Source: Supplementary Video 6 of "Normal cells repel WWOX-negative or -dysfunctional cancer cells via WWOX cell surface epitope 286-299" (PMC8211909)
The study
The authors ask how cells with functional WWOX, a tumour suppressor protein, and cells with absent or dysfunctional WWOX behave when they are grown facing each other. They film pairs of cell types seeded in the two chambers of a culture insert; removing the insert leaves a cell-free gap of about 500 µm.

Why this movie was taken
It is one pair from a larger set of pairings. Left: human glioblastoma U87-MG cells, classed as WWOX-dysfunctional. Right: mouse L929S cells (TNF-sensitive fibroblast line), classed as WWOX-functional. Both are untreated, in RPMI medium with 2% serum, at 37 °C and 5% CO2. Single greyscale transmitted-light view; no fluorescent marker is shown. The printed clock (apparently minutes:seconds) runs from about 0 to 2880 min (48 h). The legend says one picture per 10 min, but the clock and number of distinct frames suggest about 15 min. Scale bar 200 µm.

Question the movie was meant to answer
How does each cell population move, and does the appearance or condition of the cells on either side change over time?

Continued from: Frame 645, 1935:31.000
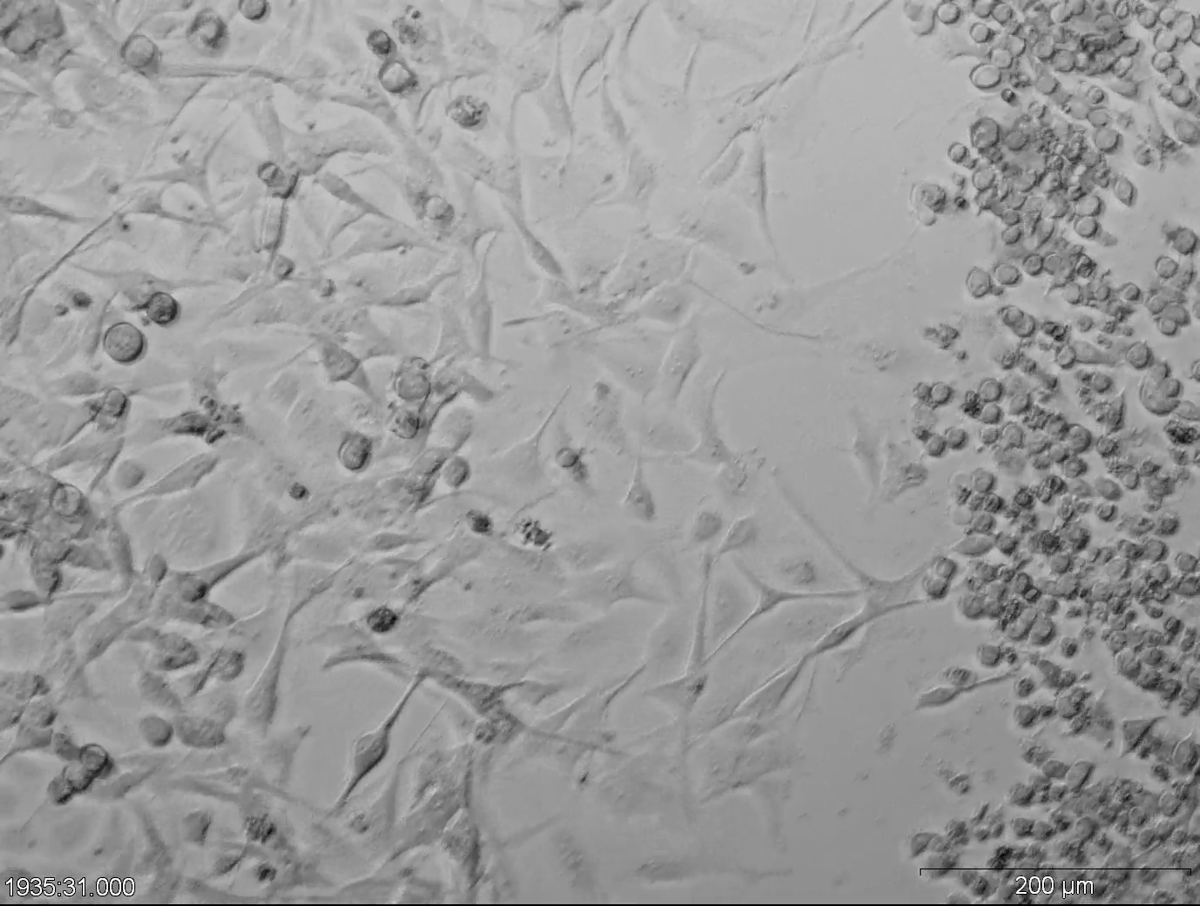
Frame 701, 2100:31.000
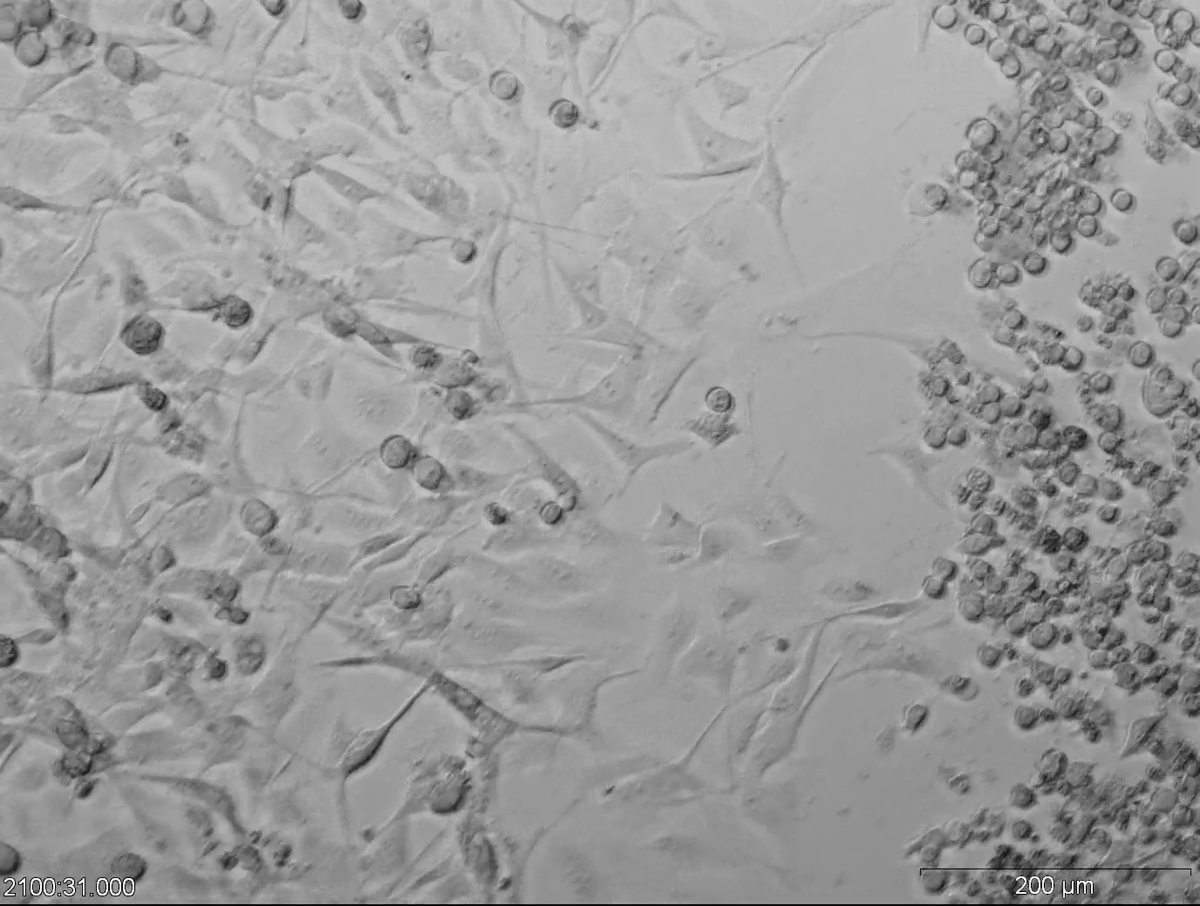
The U87-MG cells are multiplying their apparent contacts with L929S, but each grip is dynamic. Over 2.75 hours the lower-central leader keeps its tip at the rounded L929S pair while its branched body and long trailing process collapse into a thin spindle, so the adhesion seems to outlast the cell's shape. Above it, the second of the two flat leaders crawls into the mid-front cluster by about 2010 min and draws out a thin tail, until its body can no longer be told from the clump; the first leader's broad lamella stays stretched behind it. The spiky cell also reaches the L929S edge. No touched cell clearly breaks down, and the knobbly L929S cells in that cluster were already so before it arrived.

Deeper in the U87-MG layer, two ragged cells near the top become smooth spheres, so their blebbing was reversible. The beaded cluster appears to draw into a compact body, which weakens my fragmentation reading unless neighbours cleared the beads. A long-rounded cell gains a partner when a neighbour rounds up at about 1995 min and moves against it, so this pair forms by meeting, not by division.

The L929S sheet gathers into clumps with wider bare spaces, about twice the bare area of the packed sheet near 1080 min, and a lower-front cell loses its long process. Weaker substrate adhesion and loss of cells probably both contribute; since the spaces open behind the front too, contact alone cannot explain them.

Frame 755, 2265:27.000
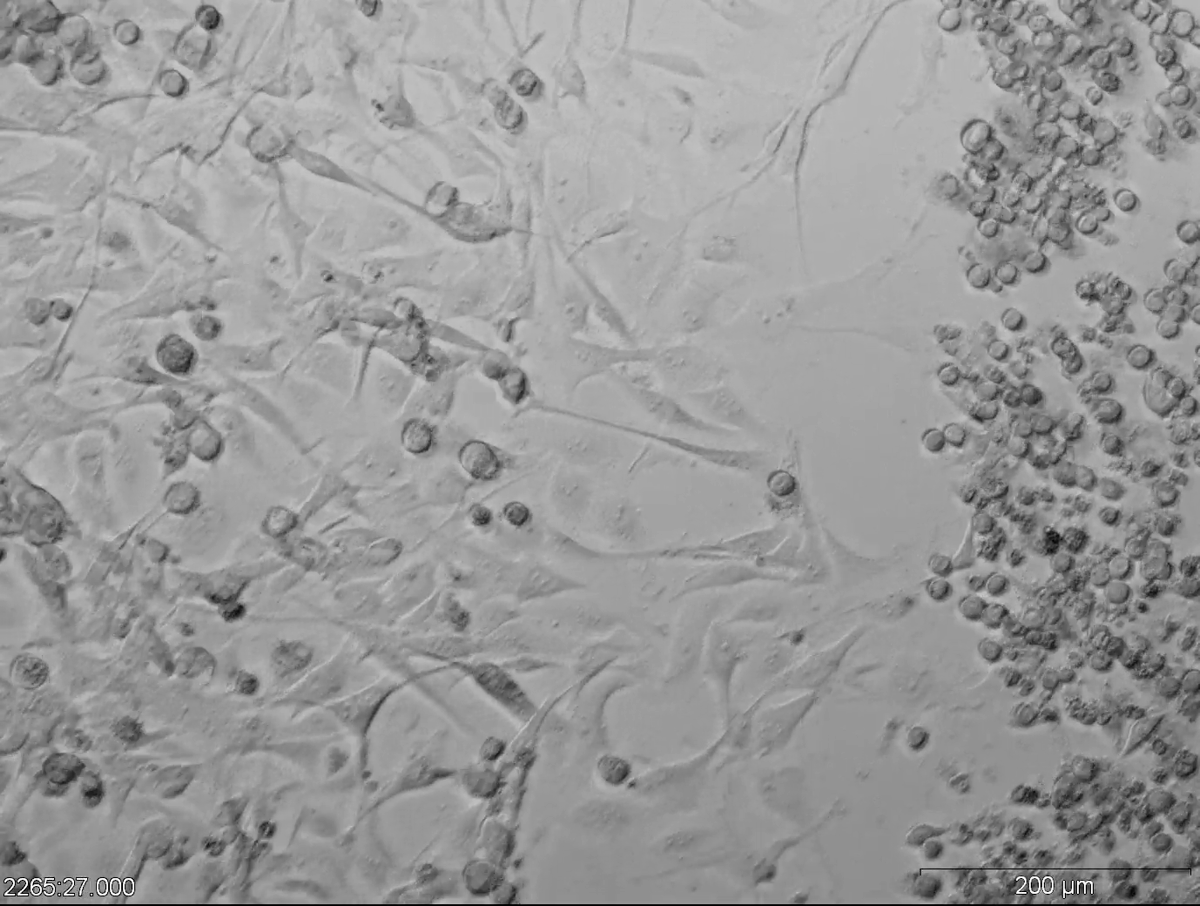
The U87-MG cells now advance through the middle of the gap by team movement. Over 2.75 hours a flat cell spreads into a fan and pushes its tip forward by roughly 50-60 µm, to within about 25-35 µm of L929S. A rounded cell and its granular neighbour shift obliquely by roughly 75 µm, about 45 µm of it toward L929S, and end just behind the fan, with a long, tapered cell trailing. A sphere should have little grip of its own, so it is probably carried on the crawling granular cell or drawn along by its own thin, spread base.

The contacts turn over. The lower-central leader shortens to a small body beside the L929S pair, and the broad sheet below it is no longer detectable, consistent with retraction.

Deeper in, the side-by-side round pair drifts apart without respreading, as expected of neighbours that had only met. One smooth sphere turns knobbly late, while the dark triangular cell spreads and branches again, favouring reversible contraction.

The L929S front does not advance. Its mid-front clump loosens into separate round cells, probably through weak adhesion, with no clear wave of lysis at the contacts.

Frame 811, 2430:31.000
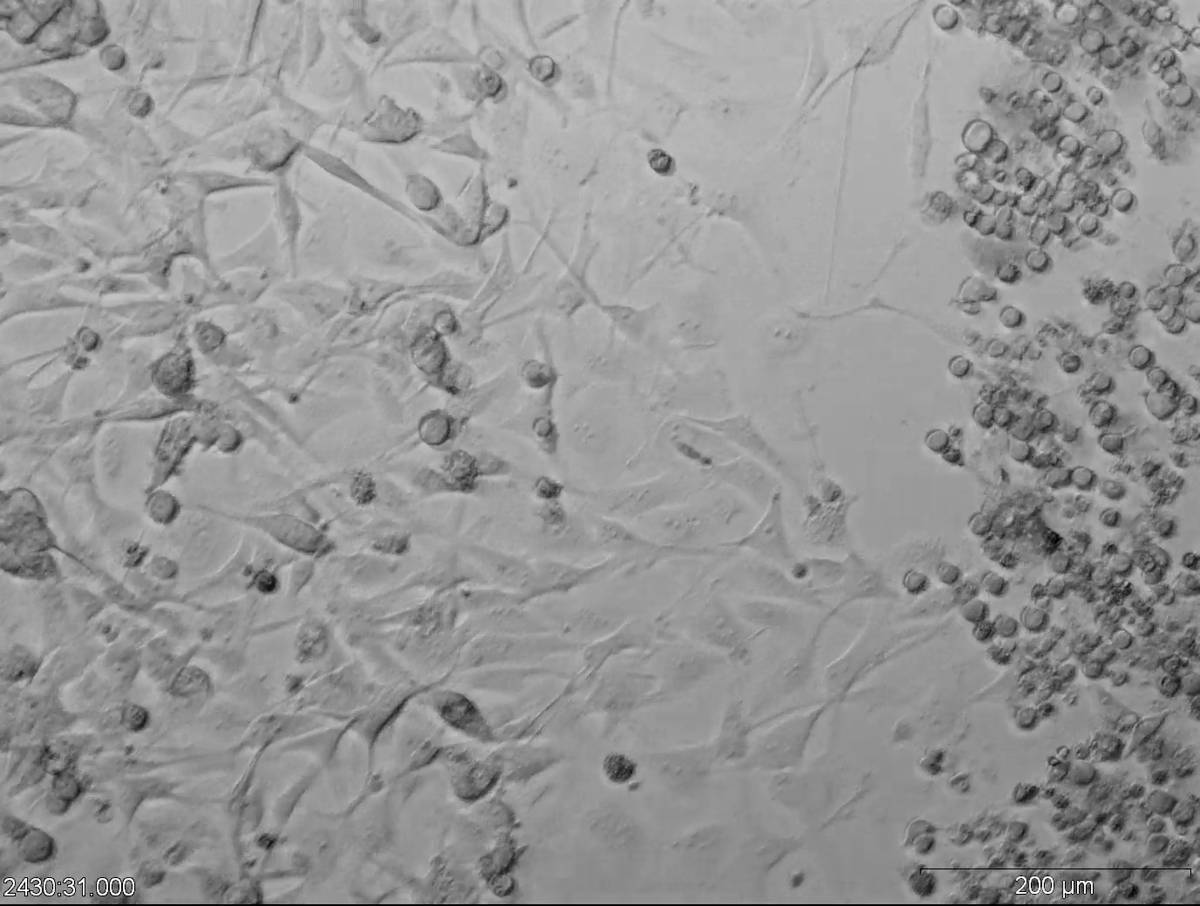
The U87-MG cells now bridge the middle of the gap, though some carriers of that advance are faltering. Over 2.75 hours the central fan crosses its last stretch and ends in a ruffled margin at the rounded L929S cells, while below it flat cells close a large patch. Higher up, a broad lamella collapses into a thin, branched process that still reaches L929S, so adhesion probably persists at the tip as the sheet retracts.

The sphere behind the fan shrinks and loses its dark rim after about 2370 min, leaving small bodies on the granular cell it had travelled with: fragmentation or engulfment could explain this. An upper-front round cell appears by 2340 min, then darkens and grows knobbly, possibly rounding into death or failed mitosis. Deeper in, one round cell respreads into a spindle while a long-smooth sphere blebs, so fates diverge.

The L929S sheet keeps breaking up. Many of its cells are granular or beaded, deep in the sheet as well as at the front, including one of an outlying pair with no visible U87-MG contact, and a rough clump forms at mid-front between widening bare spaces. This suggests widespread blebbing and probable death, yet many smooth round cells remain, some of them touched, so contact alone is a poor explanation.

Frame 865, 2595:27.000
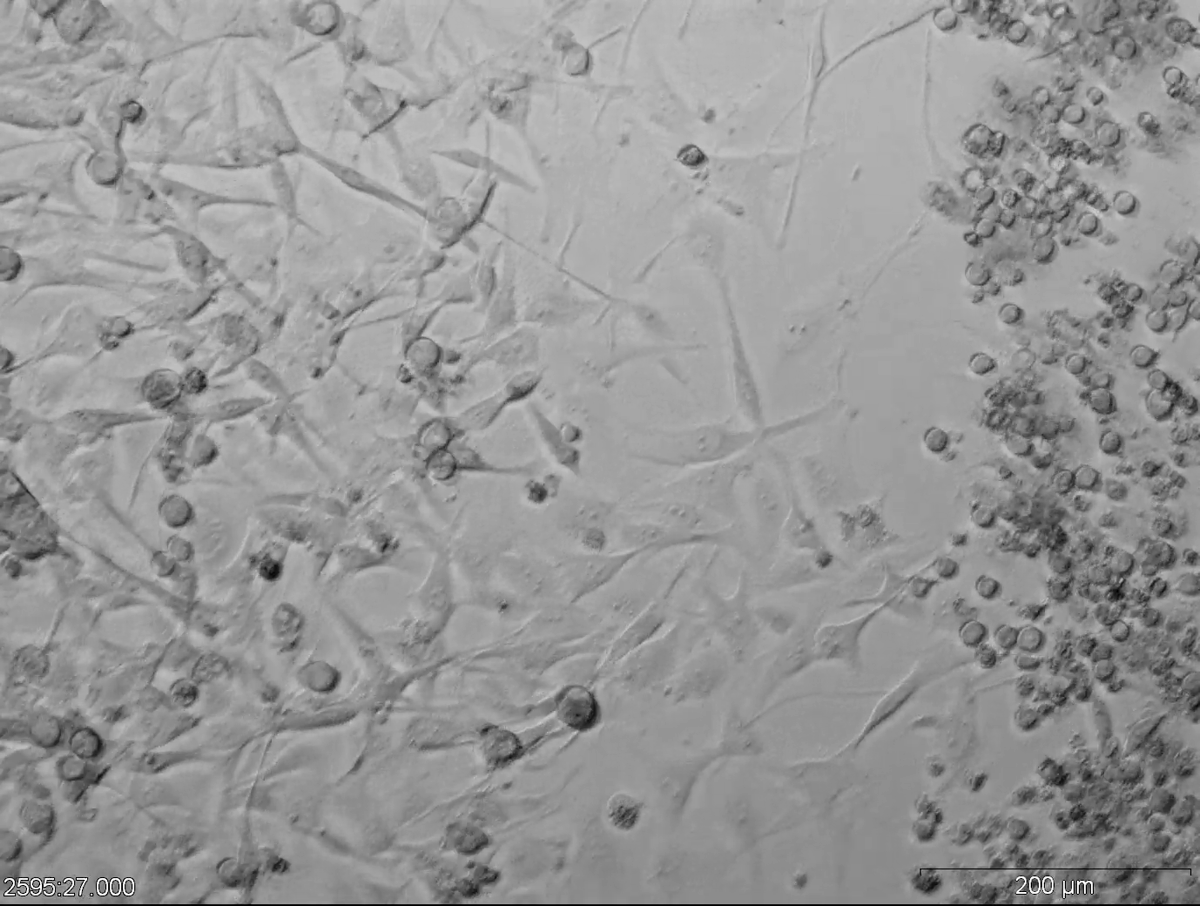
The U87-MG cells hold their bridge, but contract much of what they had spread. Over 2.75 hours the central fan narrows into a triangular body with a slender process still touching the rounded L929S cells. Above it, a very thin, flat cell apparently draws into a long spindle within about 30 minutes, probably by actomyosin pulling it in after weak adhesions release. The branched contact at mid-front loses its lower tip, so that grip did not last.

Deeper in, a dark, tapered cell rounds within 30 minutes and stays spherical for over 2 hours, consistent with mitotic arrest or stress. One knobbly cell becomes smooth, then shifts until it touches a neighbouring sphere, another pair formed by meeting rather than division. A nearby beaded body scatters into pieces, favouring fragmentation there.

The L929S cells make no advance, and their front thins as bare spaces widen. One large sphere in its upper cluster turns knobbly, and the granular member of the outlying pair is no longer distinct, either lost or merged with its smooth partner. Granular and beaded cells are spread through the whole sheet, among many that stay smooth and round, so deterioration is broad but does not strike every cell.

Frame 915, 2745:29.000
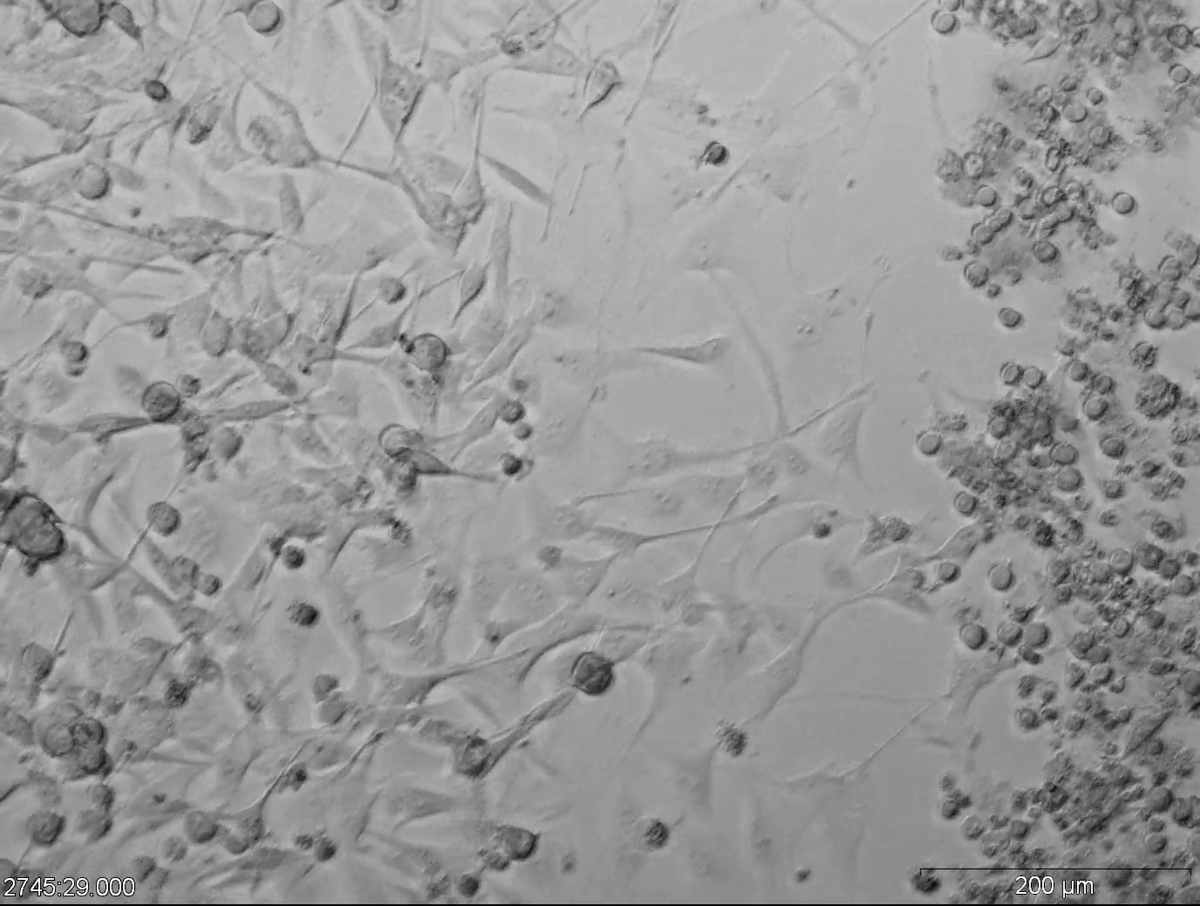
The U87-MG cells keep their bridge, but more as rearranging, tethered cells than an advancing sheet. Over 2.5 hours the central cell behind the contact stretches into a long, arched body, with its process still at the rounded L929S pair, as expected if a held adhesion carries tension. Just above, the long spindle thins into a faint curved band while its neighbour opens a triangular lamella toward L929S, so the earlier contraction was probably part of a cycle of respreading.

Deeper in, one bubbly oval cell turns ragged by 2640 min, then condenses into a compact dark body, an order that favours apoptosis over reversible blebbing. A nearby smooth sphere holds until about 2685 min, then gives way to two smaller round bodies; late division or fragmentation would both fit. A ragged body also appears in the lower gap within 30 minutes, either rounded up there or drifted in.

The L929S front makes no broad advance. Its mid-front clump looks denser and rougher, and a large knobbly body emerges behind it, suggesting aggregation with local blebbing.

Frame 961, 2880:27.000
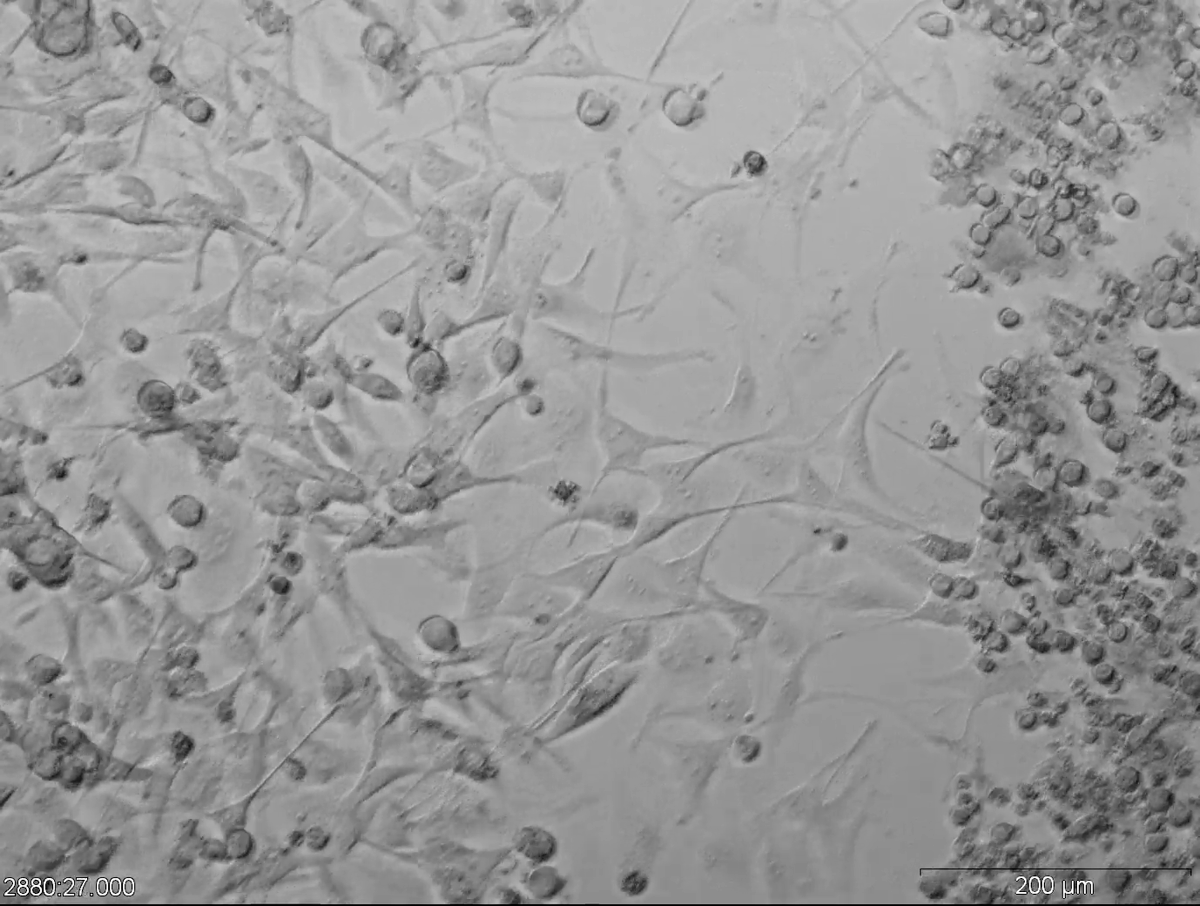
The U87-MG cells end the 48 hours still strengthening their bridge. A ragged cell crawls the last 40 µm or so to the L929S edge in just over 2 hours, about 20 µm per hour, and lengthens into a spindle there. It is the granular cell that had carried the shrinking sphere, so hours of ragged texture had not stopped it moving or spreading. The triangular lamella beside it narrows into a concave crescent with its tip about 30 µm farther along the L929S front, as expected of a margin under actomyosin tension between a few adhesions.

Rounding remains a poor guide to death. A large, textured sphere starts to taper by 2775 min and is a flat spindle by 2805. Three smooth spheres appear in that same half hour, one deeper in the layer and two near the upper front, and stay round: mitosis and stress both fit.

The L929S cells never invade. One sphere ahead of the mid-front becomes beaded, probably by fragmentation, and a dense, dark core forms in the clump behind it, where a thin process ends. Most of the sheet is now rounded, granular or clumped. Contact might contribute, but many touched neighbours remain smooth, and this unlabelled pairing cannot assign the difference to WWOX.

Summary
The U87-MG and L929S cells share medium across a gap that opens when the insert is removed, so secreted factors can act first and contact only later. For about 90 min both sides mostly remodel in place; a local U87-MG lamella then spreads by 90-105 min. By 435 min the U87-MG cells have turned into the gap, and fronts advance about 10-20 µm per hour through 795 min, probably by actin protrusion, adhesion and contraction. Some U87-MG cells also divide. Their advance then becomes uneven, with leaders, cords and thinly covered patches. Apparent contact with L929S begins at about 1845-1935 min, and cells bridge the middle by 2430 min, although the gap never fills completely.

The L929S cells protrude but make no net advance. Their sheet first fills in: bare ground within it falls from about 20% to 6% by 1080 min. It then reverses, with dark, knobbly cells increasing from about 1080 min at every depth, and rounding, clumping and widening bare spaces that reach about 14% at the end. This deterioration is widespread, though many smooth round cells remain.

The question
The movement part is answered clearly for this pair: U87-MG cells cross the gap while the L929S front holds (0, 435, 795, 1080, 1935 and 2880 min). The condition part is answered partly. L929S cells change from a filling, angular sheet to rounded, clumped and granular cells (1080 against 2100 and 2880 min), and the change is evident at 1320-1770 min, before apparent contact. U87-MG cells remain spread and motile, although some round, bleb or probably fragment. Death is not measured, and the movie cannot assign either behaviour to WWOX, because species, tissue origin, density and serum response also differ or could matter. In the study's movie of L929S facing L929R in 10% serum, the L929S edge also hardly moves and many L929S cells are rounded from the start, so a static front and rounding alone do not require U87-MG.

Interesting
First, L929S cells turn knobbly and separate before visible contact, behind their front as well as at it. A U87-MG secreted factor, crowding or low serum could weaken adhesion or trigger death. In other work, Wwox-knockout fibroblasts raised redox activity and propidium iodide uptake in wild-type cells across a 500 µm gap [PMC6529460], so action at a distance is plausible. I am confident of the timing, not the cause. L929S facing L929S in 2% serum, U87-MG-conditioned medium, TNF blockade and annexin V/propidium iodide imaging would separate these.

Second, many U87-MG cells become spheres. Some divide within about 30 min (375-405 min) and one two-lobed cell flattens into two cells by 930 min; others stay round for hours, then respread, bleb or fragment, and some side-by-side pairs form only by meeting. Normal mitosis, mitotic delay, stress and early death may coexist. Reversibility is fairly certain, but the mechanisms are not. Histone-GFP with a live caspase reporter would assign fates, and more serum would test stress.

Third, U87-MG tips stay beside L929S cells while the bodies behind them collapse, lengthen or branch. WWOX-negative MDA-MB-231 cells were reported to turn back after meeting L929 cells [PMC6529460]; here single processes retract, but no general retreat is seen. A held adhesion under tension is plausible, but physical contact is unproven. Separate membrane labels, paxillin imaging and laser cutting of the process, watching for recoil, would test it.

